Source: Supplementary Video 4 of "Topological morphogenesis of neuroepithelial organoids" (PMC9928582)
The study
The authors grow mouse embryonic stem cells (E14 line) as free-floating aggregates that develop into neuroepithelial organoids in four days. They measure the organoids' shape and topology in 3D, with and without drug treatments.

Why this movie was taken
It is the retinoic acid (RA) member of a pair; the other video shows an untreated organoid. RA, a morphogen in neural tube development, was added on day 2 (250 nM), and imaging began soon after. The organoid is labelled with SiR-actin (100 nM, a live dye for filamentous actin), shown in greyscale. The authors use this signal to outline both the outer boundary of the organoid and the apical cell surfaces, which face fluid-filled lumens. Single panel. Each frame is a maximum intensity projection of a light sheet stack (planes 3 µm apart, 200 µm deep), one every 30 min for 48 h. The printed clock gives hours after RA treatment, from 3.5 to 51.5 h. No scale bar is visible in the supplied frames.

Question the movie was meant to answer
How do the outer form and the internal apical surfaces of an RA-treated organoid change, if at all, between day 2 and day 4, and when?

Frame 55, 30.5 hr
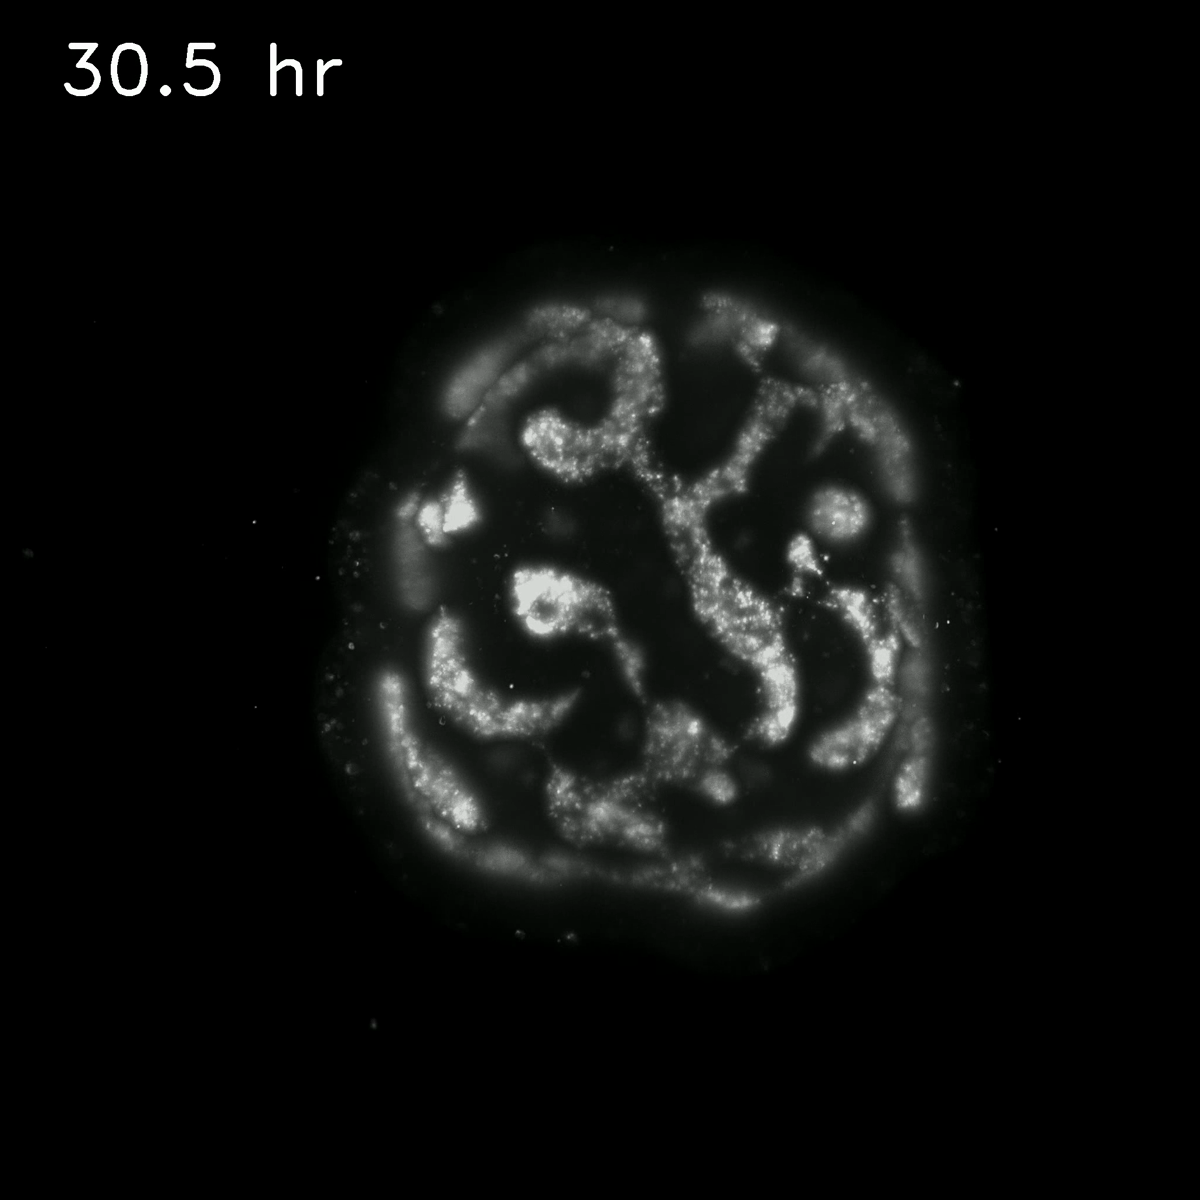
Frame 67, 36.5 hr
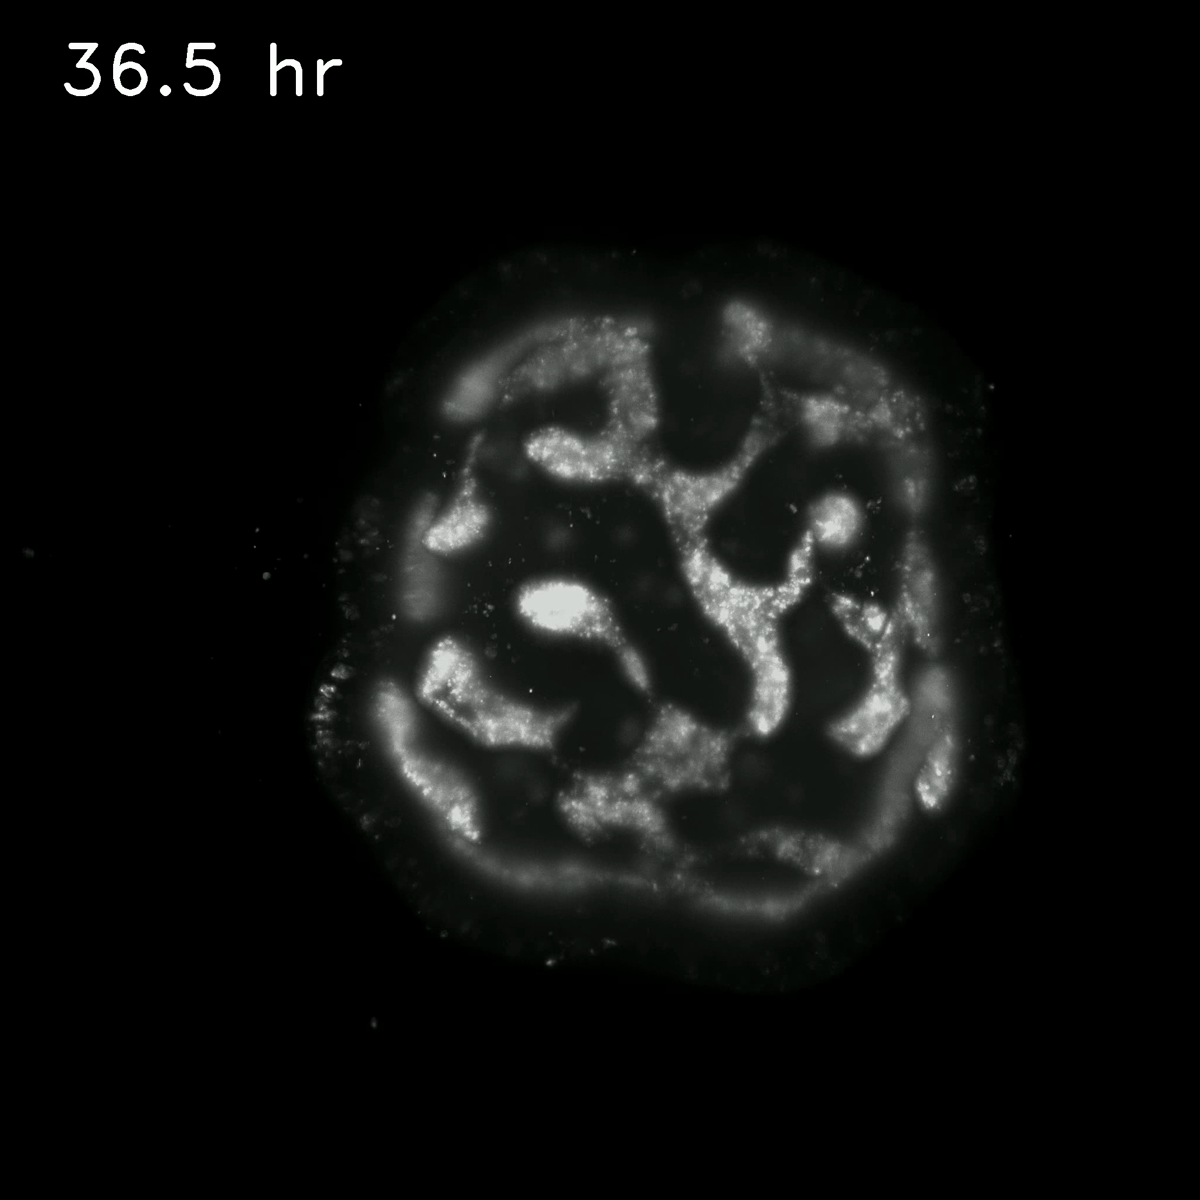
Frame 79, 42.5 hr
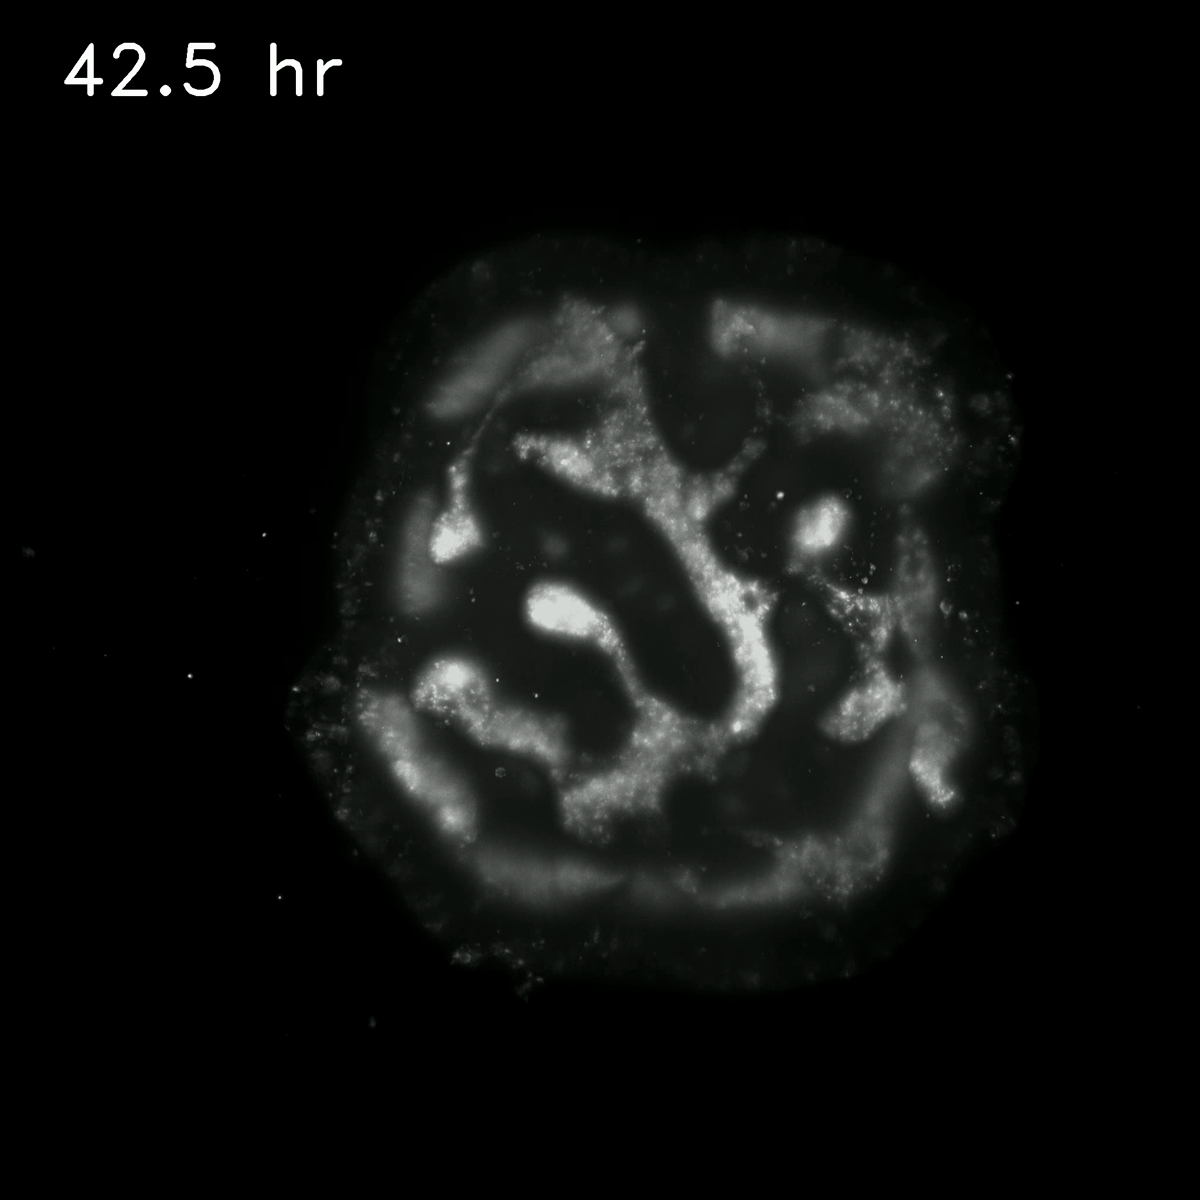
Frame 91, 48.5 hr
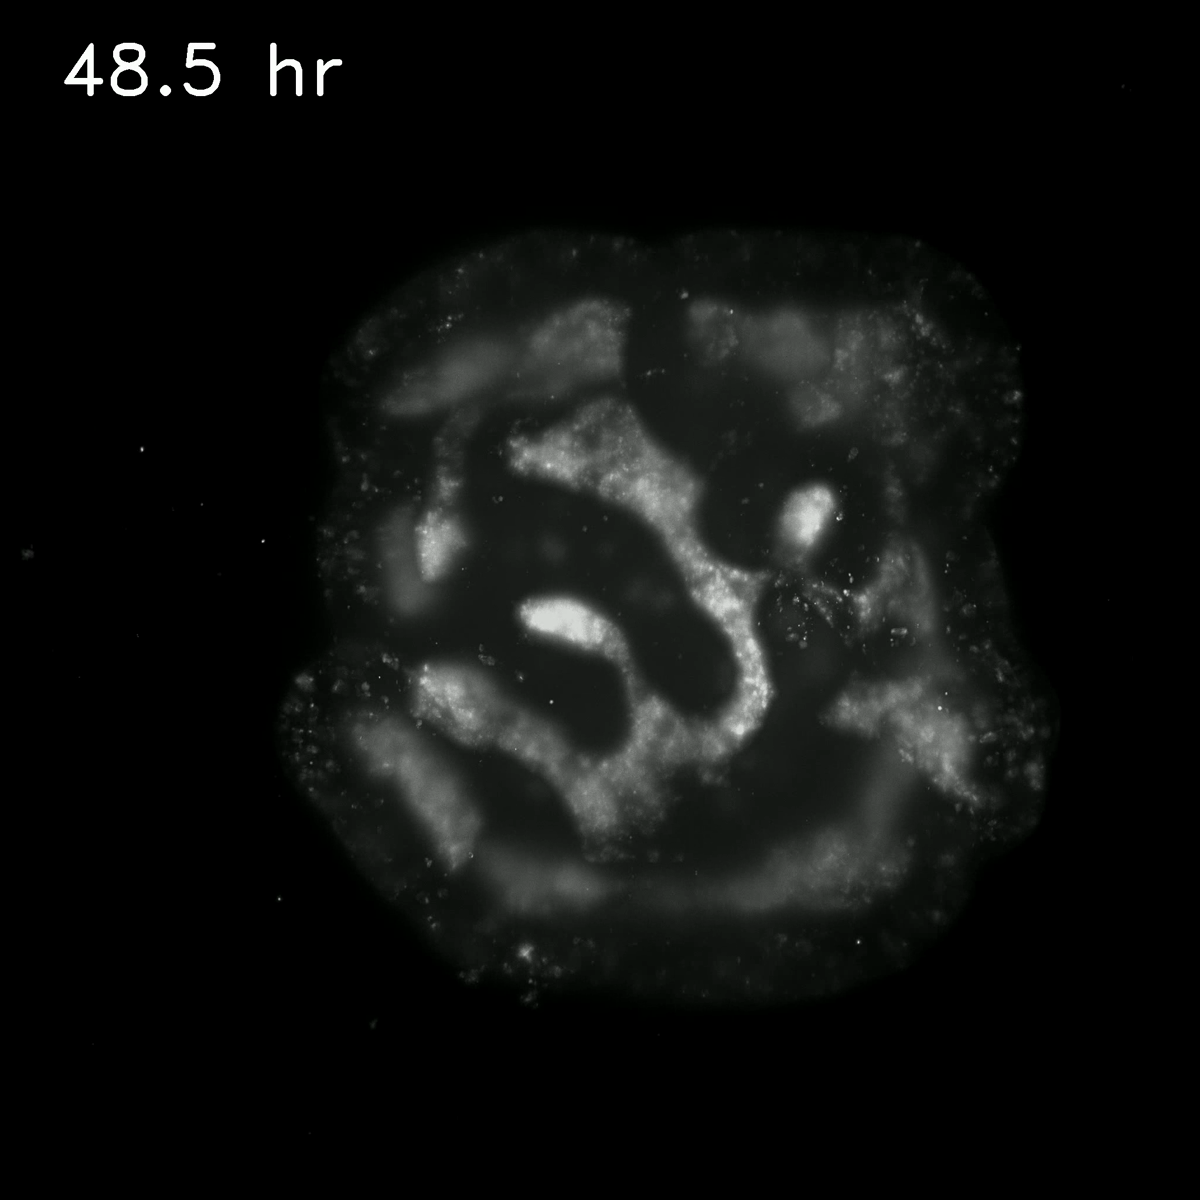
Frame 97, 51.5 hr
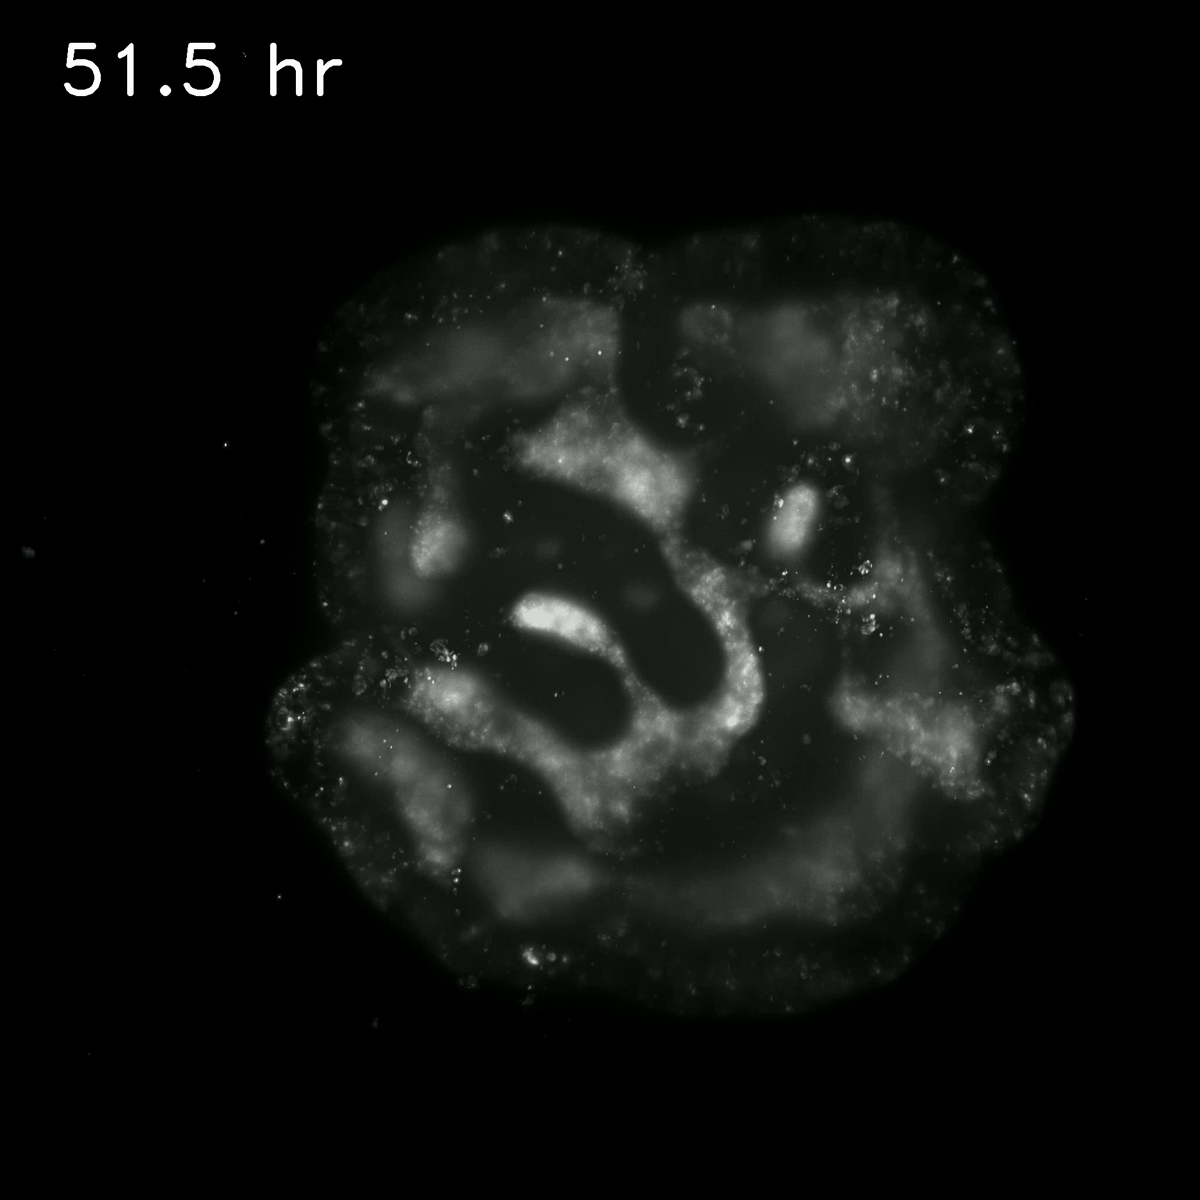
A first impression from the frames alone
Centre-to-periphery apical links are lost while interior links persist, as the outer surface begins to lobe. Seen: the side arm parts by about 39.5 h, the peripheral branch thins from about 33 h to a stub by about 40 h, and the link to the upper peripheral band parts by about 45.5 h. The links among the bright patch, lower patch, curved tract and central tract form and last. Broad lobes appear over the same hours. Inference: the tissue moves from net joining to a biased fission that separates the core from the periphery. Epithelial growth and bending of the outer layer could stretch these necks until they close, or loss of the links could free the peripheral sectors to bulge. The notes record single breaks but not this directional bias or its overlap with lobing. Only a few links break and some peripheral links strengthen, so the bias may be chance or depth overlap.

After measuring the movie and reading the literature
Some lumen links break, but not mainly radially
In one retinoic-acid-treated mouse neural organoid, two of three named links between a central and an outer lumen tract part late, but at least two links along the rim part as well, so a special separation of core from rim is not shown.

The first reader proposed that, as this RA-treated organoid becomes lobed, its inner apical tract is cut off from the rim while inner links persist. What could not be tested comes first: true link direction in 3D, raw-stack connectivity, replicate RA movies and cause. The checks that could be run do not support the bias.

Two of the three named centre-to-rim breaks are real as signal loss. By the weakest point of each link, the side arm to the rounded focus rises to 0.45 of tract brightness at 35-36.5 h and falls to 0.12 at 39.5 h. The branch falls from 0.79 at 30.5 h to 0.08 at 41 h. The third, the hooked band, weakens to 0.17-0.36. Three of three interior links strengthen, and a dark-gap control stays at 0.01-0.03.

The authors' surface of the same organoid confirms the side arm (with re-touching at about 44-46 h) and branch losses. It shows the hooked band in contact to 49.5 h, although overlap could hide a gap. In the same surface two of three rim links are lost, by about 33 and 39 h, and the third flickers. All three splits found automatically lie at 0.83-0.89 of the radius, but that search missed the side arm and branch. Against my reading, the movie's intensity score does not show the left rim link parting and is noisy on the right. So I can say that a bias is not demonstrated, not that it is excluded.

Projection adds a deeper doubt. Fixed RA organoids have large lumens in an outer shell and small foci inside. A tract central in projection may therefore lie beneath the near surface, making a radial-looking link tangential in 3D (inference).

Lobing overlaps the breaks but shallow clefts exist by 26-27.5 h and deepen gradually; no order of cause follows. Signal loss also contributes: rim bands dim, the segmentation keeps only the brightest class on voxels near 2.8 um, and an untreated rim flank fragments late.

The paper describes fusion only and calls the fall in lobule number monotonic. Yet its RA curves turn upward late, genus falls and the largest lobule's bending term drops; untreated N-g also turns up after about 44 h, which weakens this. The nearest other work opened reports permeability-driven lumen disconnection in pancreatic organoids.

Conclusion: late link remodelling in one organoid, already implied by the paper's plots; direction and mechanism unproven.

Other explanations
1. Radially biased fission coupled to lobing (about 10%). For: in the intensity score all three centre-to-rim links fall while three interior links rise, over the hours of lobing. Against: rim links also part and the hooked band stays in contact in the surface; shallow clefts precede the breaks. Timing cannot show cause.
2. Signal and threshold loss as the main cause (about 25%). For: rim bands dim; multi-Otsu per stack with voxels near 2.8 um drops thin necks; links flicker and re-touch; the untreated organoid's rim fragments late, and untreated N-g also turns up after about 44 h. Against: the side arm falls between bright tracts.
3. Projection geometry, which may act with any of these (not ranked). Depth of the 'central' tract is unknown. In fixed RA organoids large lumens lie in a shell with small foci inside, so a tract central in projection may lie under the near surface and a 'radial' link may be tangential in 3D (inference). Overlap may also hide a real hooked-band gap in the rendering.

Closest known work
Nearest: PMC9928582 (source, opened). Same organoid; late RA rise in N, fall in genus and lobed, separated lumens are shown. Left as new: only the dated history of individual links and one partner change; no general rule.
PMC12807866 (passages opened): pancreatic organoids; raised permeability turns one spherical lumen into several, and branching organoids hold a large star-shaped lumen plus smaller peripheral lumina. Same: disconnection and centre/periphery layout. Differs: tissue and cause, no RA.
PMC12390842 (passages opened): live brain organoids; lumen fusions counted, no fission found in passages.
PMC12238380 (passages opened): lumen nucleation and fusion to one lumen; no fission found in passages.
PMC4401649 (search abstract only): vascular pruning, a loose analogy.

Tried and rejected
- Whole-projection component counts merge depths (2-7 components from 38 h on the printed frame series are unreliable), so no break rate was taken from them.
- Outline solidity changes little (0.979 to 0.965 in the movie, 35 to 49.5 h) and is less sensitive than cleft depth.
- Cleft depth against rim signal by angle: correlation -0.34 to 0.03, so no firm link between rim gaps and clefts.
- Surface test for the curved tract is uninformative: joined throughout via an overlapping outer band.
- Video 6 clock reads 4 h later than Video 8 at the same frame; Video 8 agrees with the main movie and was used.

